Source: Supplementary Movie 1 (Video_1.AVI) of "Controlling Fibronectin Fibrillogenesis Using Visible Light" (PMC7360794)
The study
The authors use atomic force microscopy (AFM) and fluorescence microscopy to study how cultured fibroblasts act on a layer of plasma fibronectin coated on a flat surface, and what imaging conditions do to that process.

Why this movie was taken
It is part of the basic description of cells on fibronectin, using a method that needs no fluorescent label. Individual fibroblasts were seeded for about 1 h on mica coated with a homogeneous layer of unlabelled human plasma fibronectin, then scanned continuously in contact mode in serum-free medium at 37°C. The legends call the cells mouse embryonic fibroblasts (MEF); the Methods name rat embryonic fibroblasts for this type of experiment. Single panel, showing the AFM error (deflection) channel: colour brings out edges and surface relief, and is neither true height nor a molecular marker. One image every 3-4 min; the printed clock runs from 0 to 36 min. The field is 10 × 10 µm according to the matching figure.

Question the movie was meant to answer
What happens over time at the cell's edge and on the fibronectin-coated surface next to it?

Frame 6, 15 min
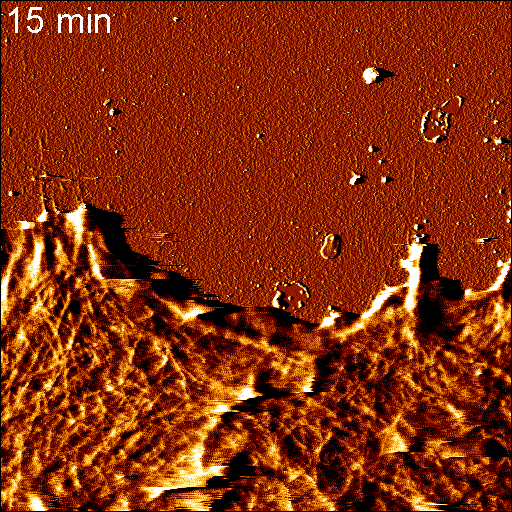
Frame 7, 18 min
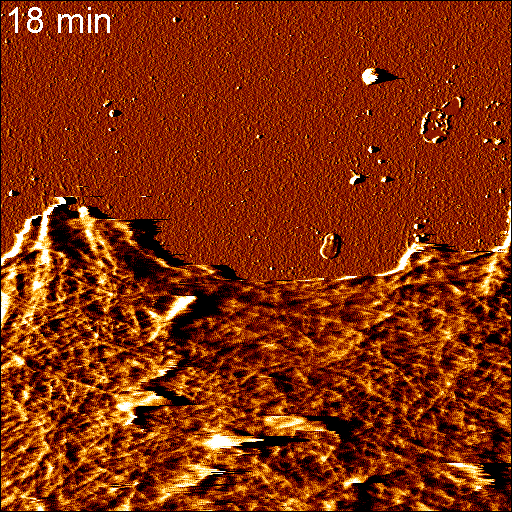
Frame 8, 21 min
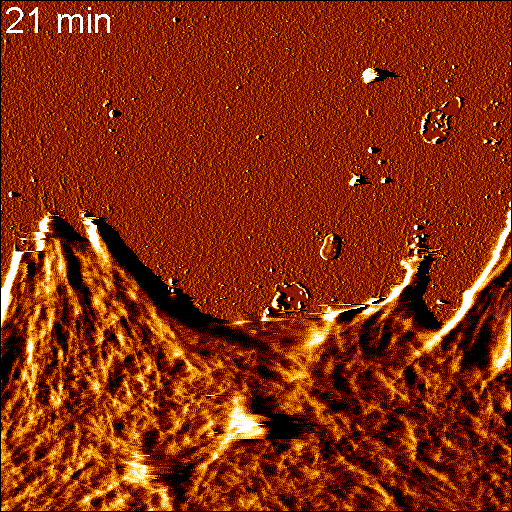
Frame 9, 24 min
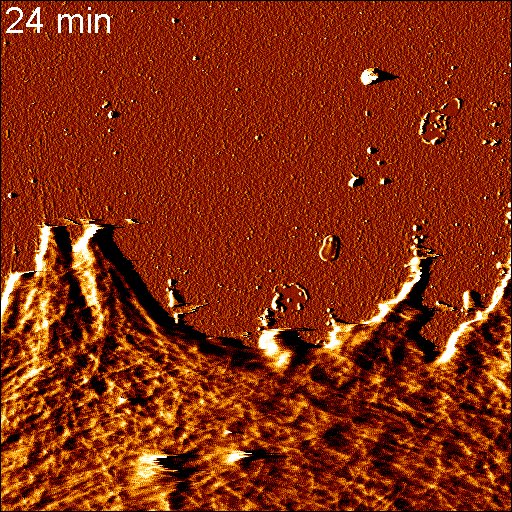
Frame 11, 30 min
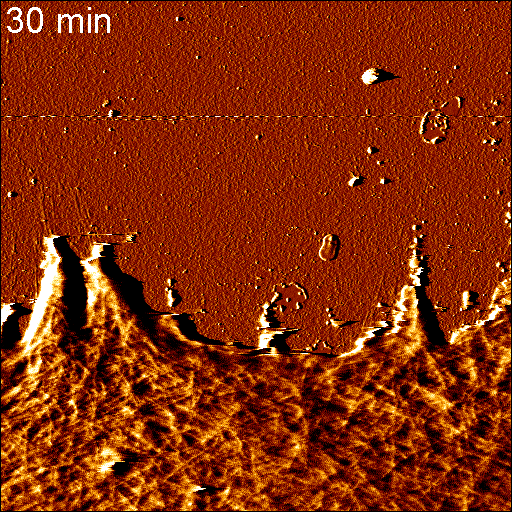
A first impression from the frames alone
Several parallel lines are revealed stepwise and seem to continue across successive retreats. Fine lines lie ahead of the first projection from 15 min and, after the larger retreat at 36 min, they are seen over a longer track leading to both prong tips, slanting more toward the inner prong where that tip moved sideways. Their older parts stay fixed. If each line is continuous, its cell-side end was extended or uncovered repeatedly as the adhesion moved, rather than made in one event. In other fibroblasts, fibrils form as integrin adhesions translocate centripetally. The several lines per tip suggest that each anchor contains several parallel pulling units. Adherent retraction fibres could give a similar picture.

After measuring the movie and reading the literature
Retreating cell tips leave growing fibronectin threads
As two anchored tips of one fibroblast pull back, fine threads in the fibronectin coat stay fixed behind them and cover a longer track after each retreat, which the source paper already reports as fibronectin fibrils being formed.

Two things must be said first. No test on these files can show that the lines in this field are fibronectin: that needs a label, a membrane dye and detergent extraction. And the join test, which asks whether each line runs on unbroken, passed at only 8 of 17 sites and failed beside the outer tip's earlier position.

When a fibroblast retreats over a fibronectin coat, its last anchored points drag on the protein beneath. The first reader saw fine lines in front of two retreating prongs of one cell and proposed that they lengthen step by step.

The lines are real. In 7 of 7 frames tested, the vacated strip holds 1.5 to 2.1 times the oriented signal of the strongest control strip. They stay fixed: between 27 and 36 min, 6 of 6 frame pairs match better than all six controls, with positions stable to about 2 pixels, or 40 nm. Both prongs show at least two lines about 0.2 µm apart, although one inner line is lost at that row in the last image. The track grows: as the tips withdraw, 7 of 7 windows behind them exceed all 48 control placements at 36 min.

Other measurements narrow the description. Faint lines precede 15 min, and the oldest stretch fades afterwards. Lines at 15 min match later ones no better than controls. The slant steepens on the inner prong only, near the tip and not at the boundary between retreats. The second projection gives inconsistent directions among particles and is not counted. The 39-min frame is an annotated copy of the 36-min one.

The best explanation is fibronectin fibrils drawn out by adhesions moving with the edge. This movie alone cannot separate growth from uncovering; in Video 3 lines stop where light was switched on while the cell kept retreating, and the authors draw that conclusion. Membrane residue is the main rival, strongest for the earliest line. Marks made by the scanning tip should fill the scanned area, as in Figure 5, and do not.

Several pulling units per anchor is untested; one splitting bundle would look the same.

The source paper already contains the finding: the movie labels the lines, Figure 1A marks them, and the text credits step-wise extension to a 2015 study I could not open. What is left is a rough spacing from two prongs. The result is sound but ordinary.

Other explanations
1. Preformed fibrils uncovered, about 5%. For: this movie cannot see below the cell. Against: Video_3 switch-off in one cell.
2. Adherent retraction fibres or membrane residue, about 7% for the lasting lines, more for the earliest one. For: a tall spike stands at rows about 140-200 in frame 5 where a line is seen in frame 6 and then fades. Against: authors' height rule (about 10 nm v over 60 nm), shallow inset, FN label in a sister sample, lasting lines fixed over 9 min.
3. Tip-made lines or scan artefact, about 3%. For: scanning untreated FN at 0.5 nN or more can make lines (Figure 5). Against: in Figure 5 the change fills the scanned square, whereas here equally scanned control areas lack the lines.
4. One bundle that splits, or side-by-side fibrils, instead of several pulling units: not separable here.

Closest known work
Nearest opened: PMC7360794 (source) - same movie, lines and mechanism. Left as new: only an approximate 0.2 µm spacing (2 prongs) and a local steepening (1 prong).
Gudzenko and Franz 2015 - not opened (a guessed id was unavailable); known only through the source: step-wise FN fibril extension during membrane retraction by live AFM, 157 ± 107 nm/min.
PMC4468872 - opened in passages: thick FN fibres are bundles of protofibrils. Same: side-by-side fibrils; differs: super-resolution of native matrix, no retreating edge.
Pankov 2000, Ohashi 2002 - not opened, cited by the source: centripetal α5β1 adhesion movement drives fibril formation.

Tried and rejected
Start at exactly 15 min: faint lines at 9 min. Persistence of the oldest rows: lost after 15 min. Frame 6 to later identity: no better than controls. Full continuity of every line: 8 of 17 join sites. Bend at a retreat boundary: not there; absent on the outer prong and inside the last step on the inner one. Repeat at the second projection: 4 of 5 windows in frame 13 exceed chance, but slopes disagree (-0.30, -0.30, +0.33, -0.21) and particles lie nearby, so not counted. 39 min as an independent image: an annotated copy. My first report called the signal two to three times control; it is 1.5-2.1 times the strongest control. A check failed on an argument. Seven searches did not return the 2015 AFM paper.

